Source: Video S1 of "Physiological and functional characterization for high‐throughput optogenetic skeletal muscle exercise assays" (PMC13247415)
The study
The authors grow flat sheets of skeletal muscle from mouse C2C12 myoblasts carrying the blue-light-sensitive channel ChR2(H134R) tagged with tdTomato. The sheets sit on fibrin gels stamped with 25 µm parallel grooves. The authors test how the tissue reacts to light pulses of different strength and length, and how daily light stimulation affects gene expression.

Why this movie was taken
It is the recording behind one panel of the light-sensitivity tests, for a single tissue at day 9 in differentiation medium, not previously exercised. It is a single grey-scale brightfield view from an inverted microscope, with no fluorescent marker shown; the plate was lit with red light to avoid unintended stimulation. The panel used one 470 nm pulse at 25 µW per square mm; pulses in this test series lasted 50 ms. The pulse can briefly saturate the camera. Filming was at 30 frames per second; the playback speed is not stated, and no clock or scale bar is visible in the two frames seen.

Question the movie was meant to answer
Does the muscle sheet move around the time of a light pulse, and if so, when, where and how much?

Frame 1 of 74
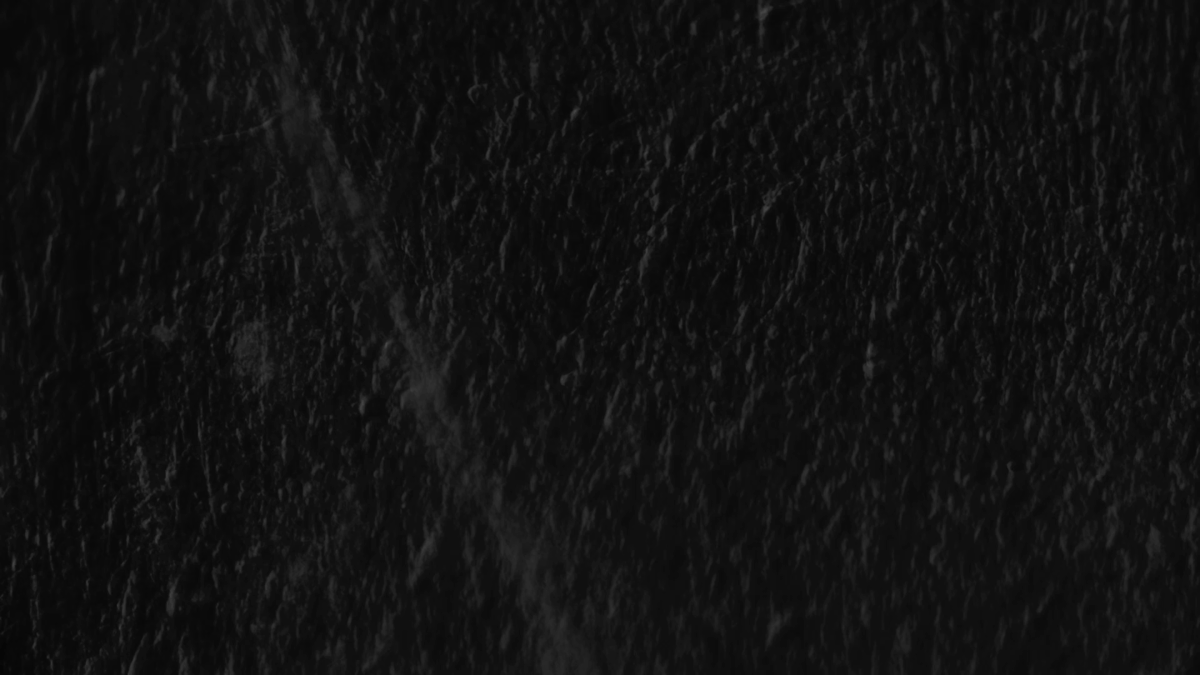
This sheet is made of C2C12 myoblasts that, after nine days in differentiation medium, should have largely fused into multinucleate myotubes, guided by the grooves of the fibrin gel. The frame fits this: refraction at cell edges picks out short, narrow ridges that mostly share one long axis, running roughly top to bottom, with some local slant. Individual myotubes, nuclei and sarcomeres cannot be resolved, so fusion and maturity have to be taken from the culture history.

Blue light should open ChR2(H134R), letting cations in and depolarising the membrane. In skeletal muscle, depolarisation acts through the voltage sensor Cav1.1 to open RyR1, releasing calcium from the sarcoplasmic reticulum; calcium binds troponin, and myosin pulls on actin. SERCA then pumps the calcium back and the fibres relax. Because the cells grip soft fibrin, their shortening should drag the sheet mainly along the myotube axis, and the gel should help it recoil. The test is whether one weak, brief pulse recruits enough fibres to do this.

The sheet is probably at rest before the pulse, with no sign of the flash, but one frame cannot rule out spontaneous twitching. The blurred oblique band crossing the alignment is probably a gel crease or out-of-focus strand, not a contracting fibre.

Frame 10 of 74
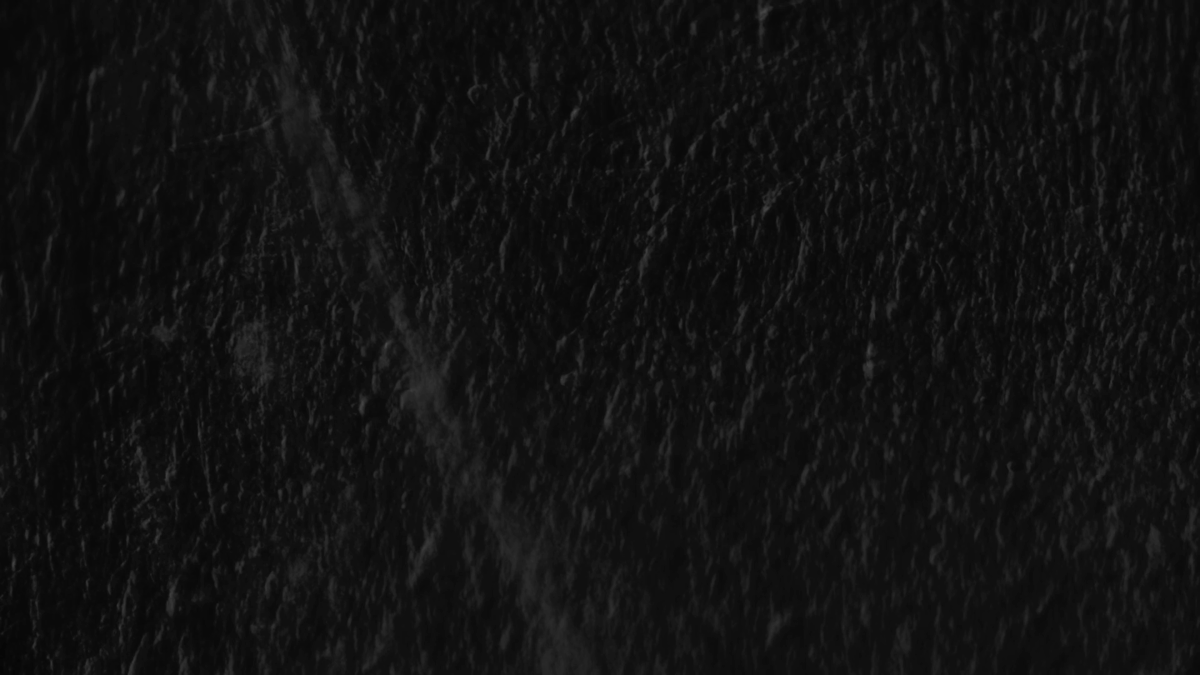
The muscle sheet stays mechanically quiet over this stretch. The aligned cell edges keep their positions, spacing and slant, with no shortening along the myotube axis and no drag on neighbouring cells. No flash appears either, so this is most likely the baseline before the pulse. It makes a spontaneous sheet-wide twitch in this window unlikely, though movements too small to resolve, or rarer twitches, remain possible: nine frames would span only about 0.3 s if the movie keeps the camera rate.

The myotubes are probably sitting near resting potential, with ChR2 closed under the red viewing light and calcium held in the sarcoplasmic reticulum, but stillness alone cannot show that; immature or poorly coupled fibres would look the same. The oblique band is equally still, which fits a passive crease or strand but does not prove it.

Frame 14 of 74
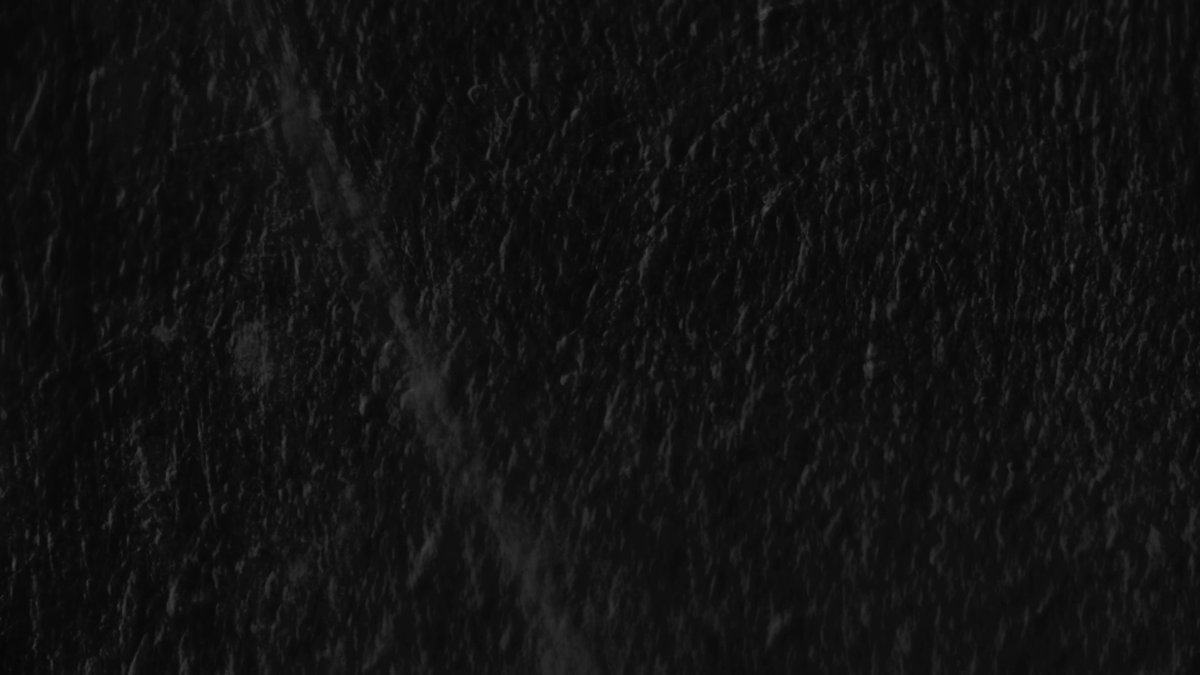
The muscle sheet is still mechanically silent. Over these four frames the myotube edges, the rounded patch beside the oblique band and the band itself all hold their places, with no shortening along the shared axis and no flash. The slight differences in contrast between frames are no larger than flicker, so they are not evidence of a local twitch.

This lengthens the quiet baseline to about 0.4 s, if playback keeps the camera rate. In other C2C12 cultures a single twitch rises and falls within a few tenths of a second, so a strong sheet-wide twitch would probably have shown by now, though slow or infrequent spontaneous beating could still be missed. The fibres are most likely still waiting for the pulse, with cross-bridge cycling too low to strain the fibrin. Whether they can respond to light remains untested.

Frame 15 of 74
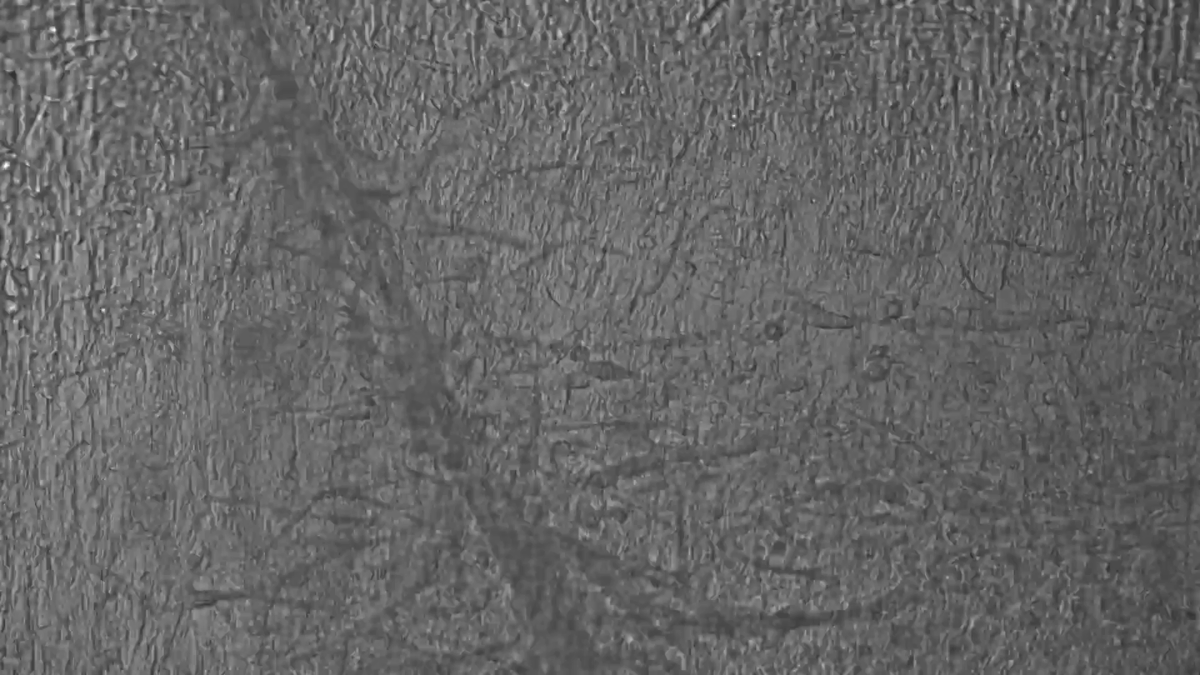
The blue pulse has most likely just reached the sheet, starting the test of whether its fibres can be driven by light. The whole field brightens within one frame, far faster and more uniformly than any cell rearrangement. ChR2 opens within milliseconds in other cells, so myotubes carrying enough channel should now be depolarising, and any that reach threshold may already be releasing calcium from the sarcoplasmic reticulum. Neither step is visible here.

Contraction cannot be judged yet. The changed lighting redraws the contrast at the cell edges, so their altered texture is not evidence of shortening. The oblique band and the rounded patch turn from light to dark but stay roughly in place, so there is no large sheet-wide shift. The dark strands lying across the myotubes were probably there already and are revealed by the new lighting; they may be gel folds or out-of-focus material. In muscle, force lags depolarisation by several milliseconds or more, so movement could follow in the next frames.

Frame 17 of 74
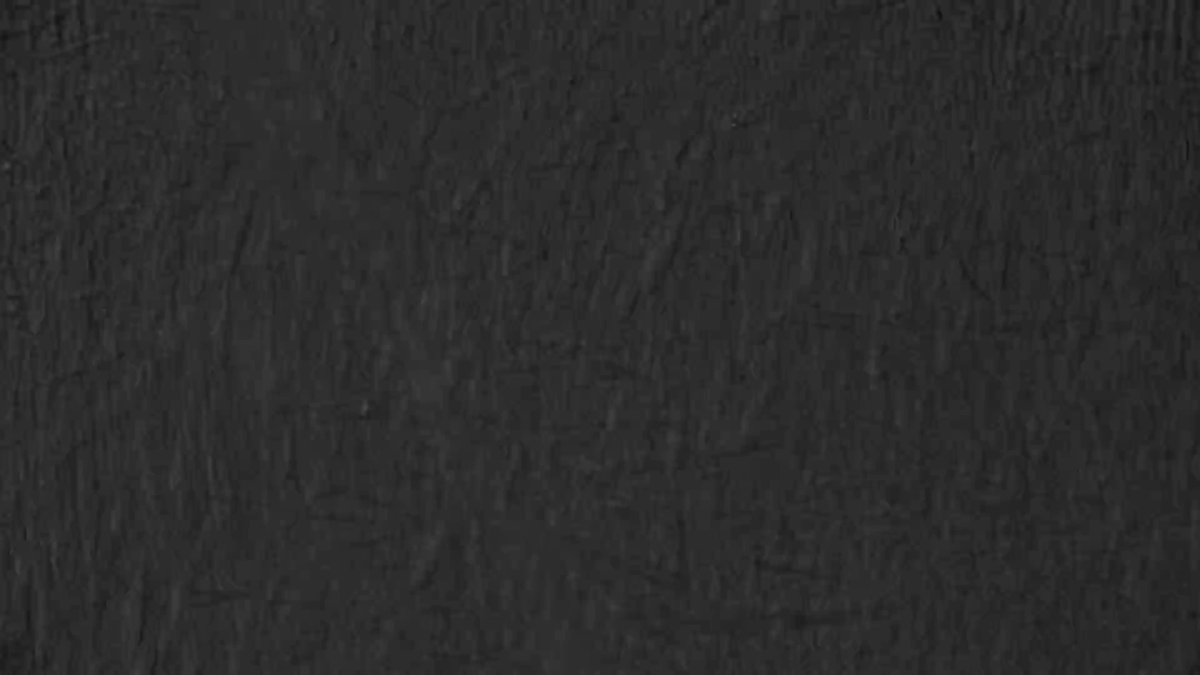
The muscle sheet has probably just begun to contract, about 0.07 s after pulse onset if playback keeps the camera rate, as the blue light fades. The field dims to an intermediate level, about a third of the way above the viewing light, so the pulse is ending within this frame. Two bright frames and a partial one are roughly what a 50 ms pulse would give at 30 frames per second, though slightly long, and support blue light arriving at frame 15.

Between the two bright frames the cell edges and cross-lying strands match, so no shortening shows yet. In the dim frame the viewing-light pattern of the cells reappears beneath the fading blue-lit pattern, and much of the sheet already lies a little off its pre-pulse position, by about 0.5% of the field height. Such a lag between light and motion fits the time needed for depolarisation, calcium release and cross-bridge force. ChR2(H134R) closes with a time constant of about 20 ms, and muscle repolarises late after longer pulses (PMC4475236), so activation can outlast the light.

Edges look drawn out along the myotube axis, as fibres moving during the exposure would appear, but compression of the mixed lighting could do the same, so the size of this first shift is uncertain.

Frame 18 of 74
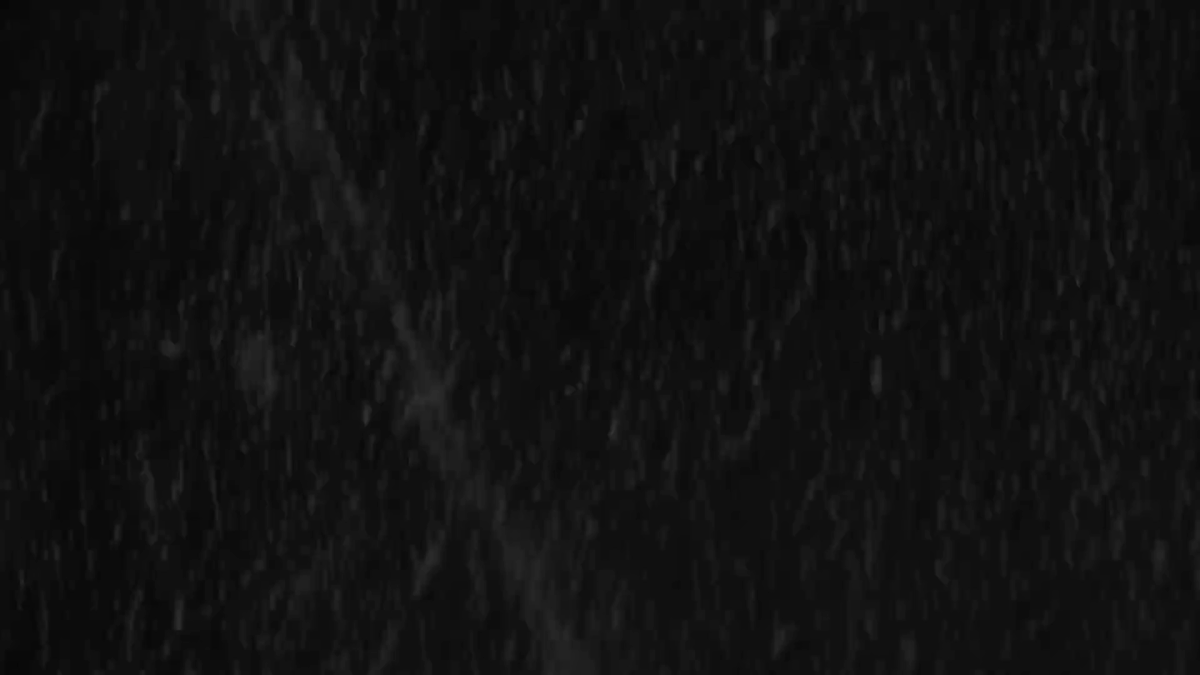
The muscle sheet is contracting strongly, about 0.1 s after pulse onset if playback keeps the camera rate. With the viewing light back, the small rounded cell, the rounded patch, the myotube edges and the spindle-shaped landmark beyond the oblique band can be matched to their pre-pulse positions, and all are displaced in one direction, mainly along the myotube axis with a smaller sideways part. The typical shift is about 2% of the field height, most of it gained since the previous frame. Such speed so soon after the light fits calcium release and cross-bridge force, even with ChR2 largely closed by now.

The sheet is not carried rigidly. Tissue along the oblique band moves less than much of the tissue on either side, and in the central tissue beyond the band landmarks close up along the myotube axis by roughly 0.6%. A knock to the plate would shift everything equally, so the uneven pull favours fibres shortening against the fibrin. The band is probably a crease or strand that resists or lags the drag.

Many edges look drawn out along the axis, as fast movement would smear them, but compression after the light change could add to this.

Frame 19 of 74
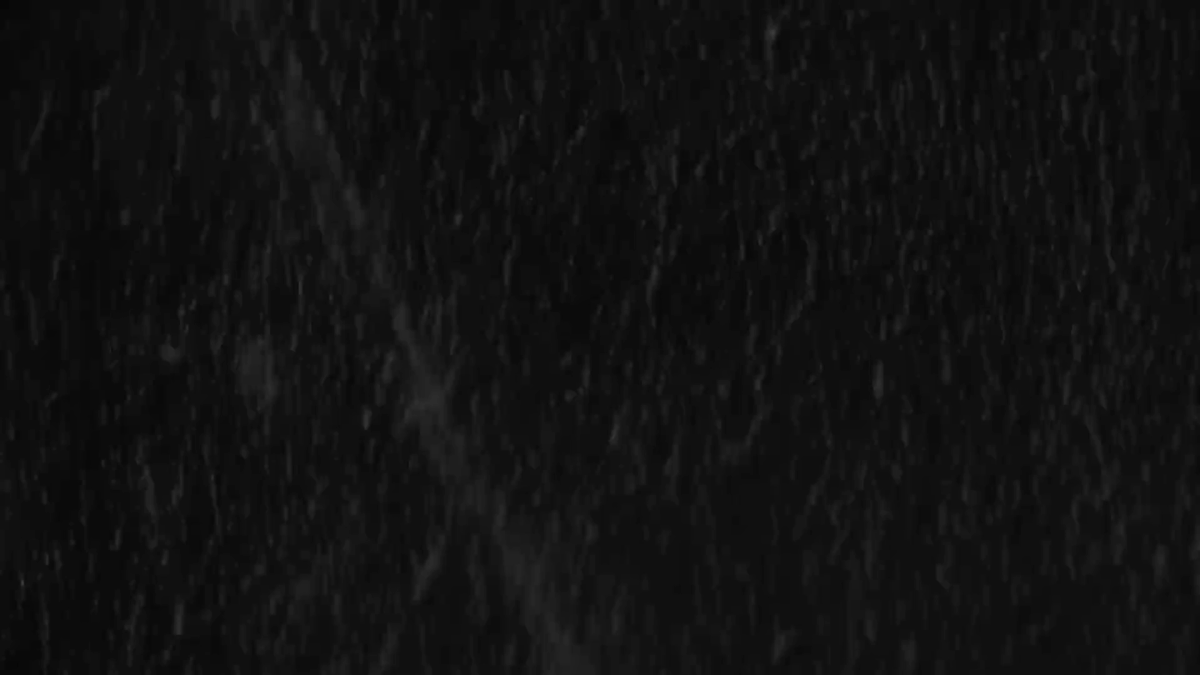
The muscle sheet is still shortening, more slowly, about 0.13 s after pulse onset if playback keeps the camera rate. The small rounded cell, the rounded patch and the bright myotube edges all move further from their pre-pulse positions in the same direction as one frame earlier, bringing the typical shift to about 3% of the field height. The lighting is the same in both frames, so it cannot explain the step. Because the step leads away from the starting positions, it is continued pull by the cross-bridges and not recoil.

The oblique band is carried along too, but still less than much of the tissue on either side, so the fibrin is dragged unevenly. Beyond the band the central tissue is now about 0.7% shorter along the myotube axis, while tissue on the near side moves with almost no local shortening. That patch is probably towed through the shared gel by fibres shortening elsewhere.

Edges look only slightly crisper than in frame 18, which could reflect slower movement or recovery from compression.

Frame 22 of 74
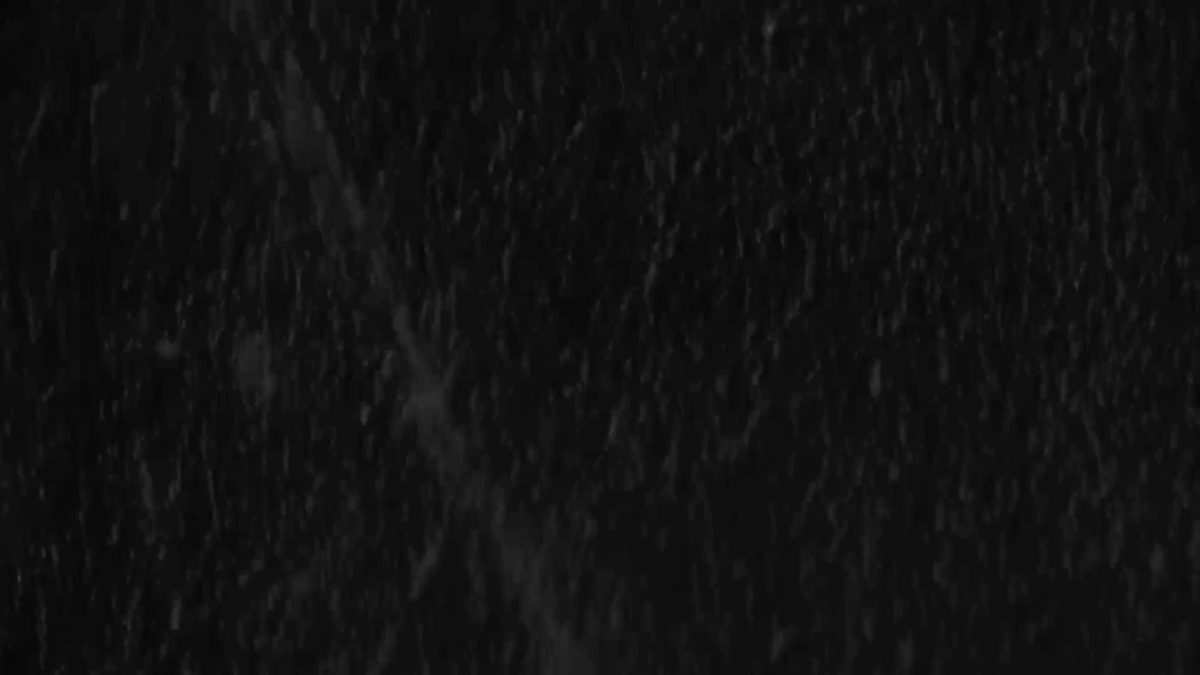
The muscle sheet reaches the top of its contraction and starts to relax. From frame 19 to 21 the small rounded cell and the myotube edges hold near their furthest point, about 3% of the field height from their pre-pulse positions, which makes frames 19 to 21 the peak, up to about 0.2 s after pulse onset if playback keeps the camera rate. Part of that plateau may be repeated frames, so its length is uncertain.

By frame 22 the landmarks step back toward their starting places, giving up about a fifth of the displacement, mainly along the myotube axis and slightly sideways. Some tissue beyond the oblique band moves back less than the tissue on the near side, and the central shortening eases from about 0.7% to 0.6%. The direction makes this recoil and not a second pull: SERCA is probably lowering calcium, cross-bridges detach, and the strained fibrin draws the fibres out again. The uneven return is what muscle pulling on gel would give and a plate jolt would not.

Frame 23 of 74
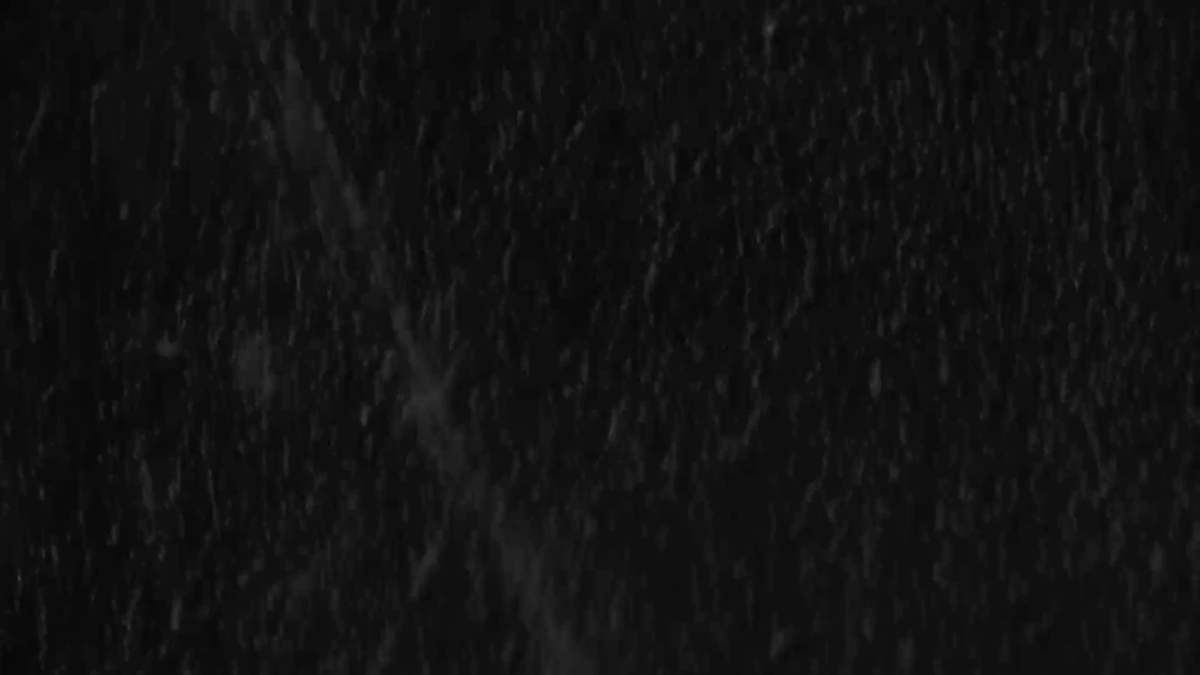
The muscle sheet does not visibly move over this frame, about 0.27 s after pulse onset if playback keeps the camera rate. The small rounded cell, the rounded patch, the bright myotube edges on both sides of the oblique band and the band itself all keep their frame 22 positions.

Those positions are still about four fifths of the way out from rest, so the fibres remain shortened and the fibrin strained. Held there, the tissue would need cross-bridges still carrying force, yet a sudden stop in the middle of recoil is unlike smooth relaxation. The frame is so close to the one before that it is probably a repeat in the video, so the pause should not be read as a physiological hold or used to time relaxation.

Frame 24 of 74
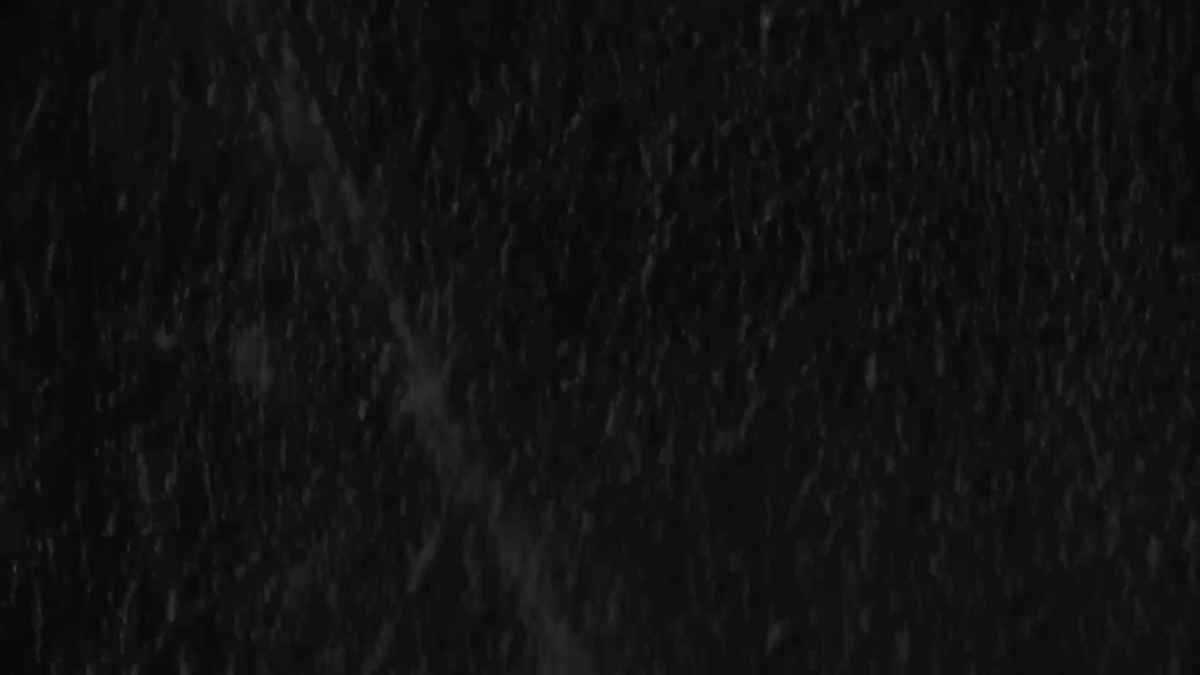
The muscle sheet is relaxing quickly, in its largest step back so far, about 0.3 s after pulse onset if playback keeps the camera rate. The small rounded cell, the rounded patch, the myotube edges on both sides of the oblique band and the band itself all move toward their pre-pulse positions, so the typical displacement falls from about 2.3% to 1.1% of the field height. A little over a third of the peak displacement remains, which puts half-relaxation roughly 0.1 s after the end of the plateau.

The shortening in the central tissue beyond the band also eases, from about 0.6% to 0.4%, so the fibres are lengthening as well as being carried back. SERCA clearing calcium and the strained fibrin pulling back would together give this. The near side of the band returns with little change in its own length, as expected of tissue towed by its neighbours.

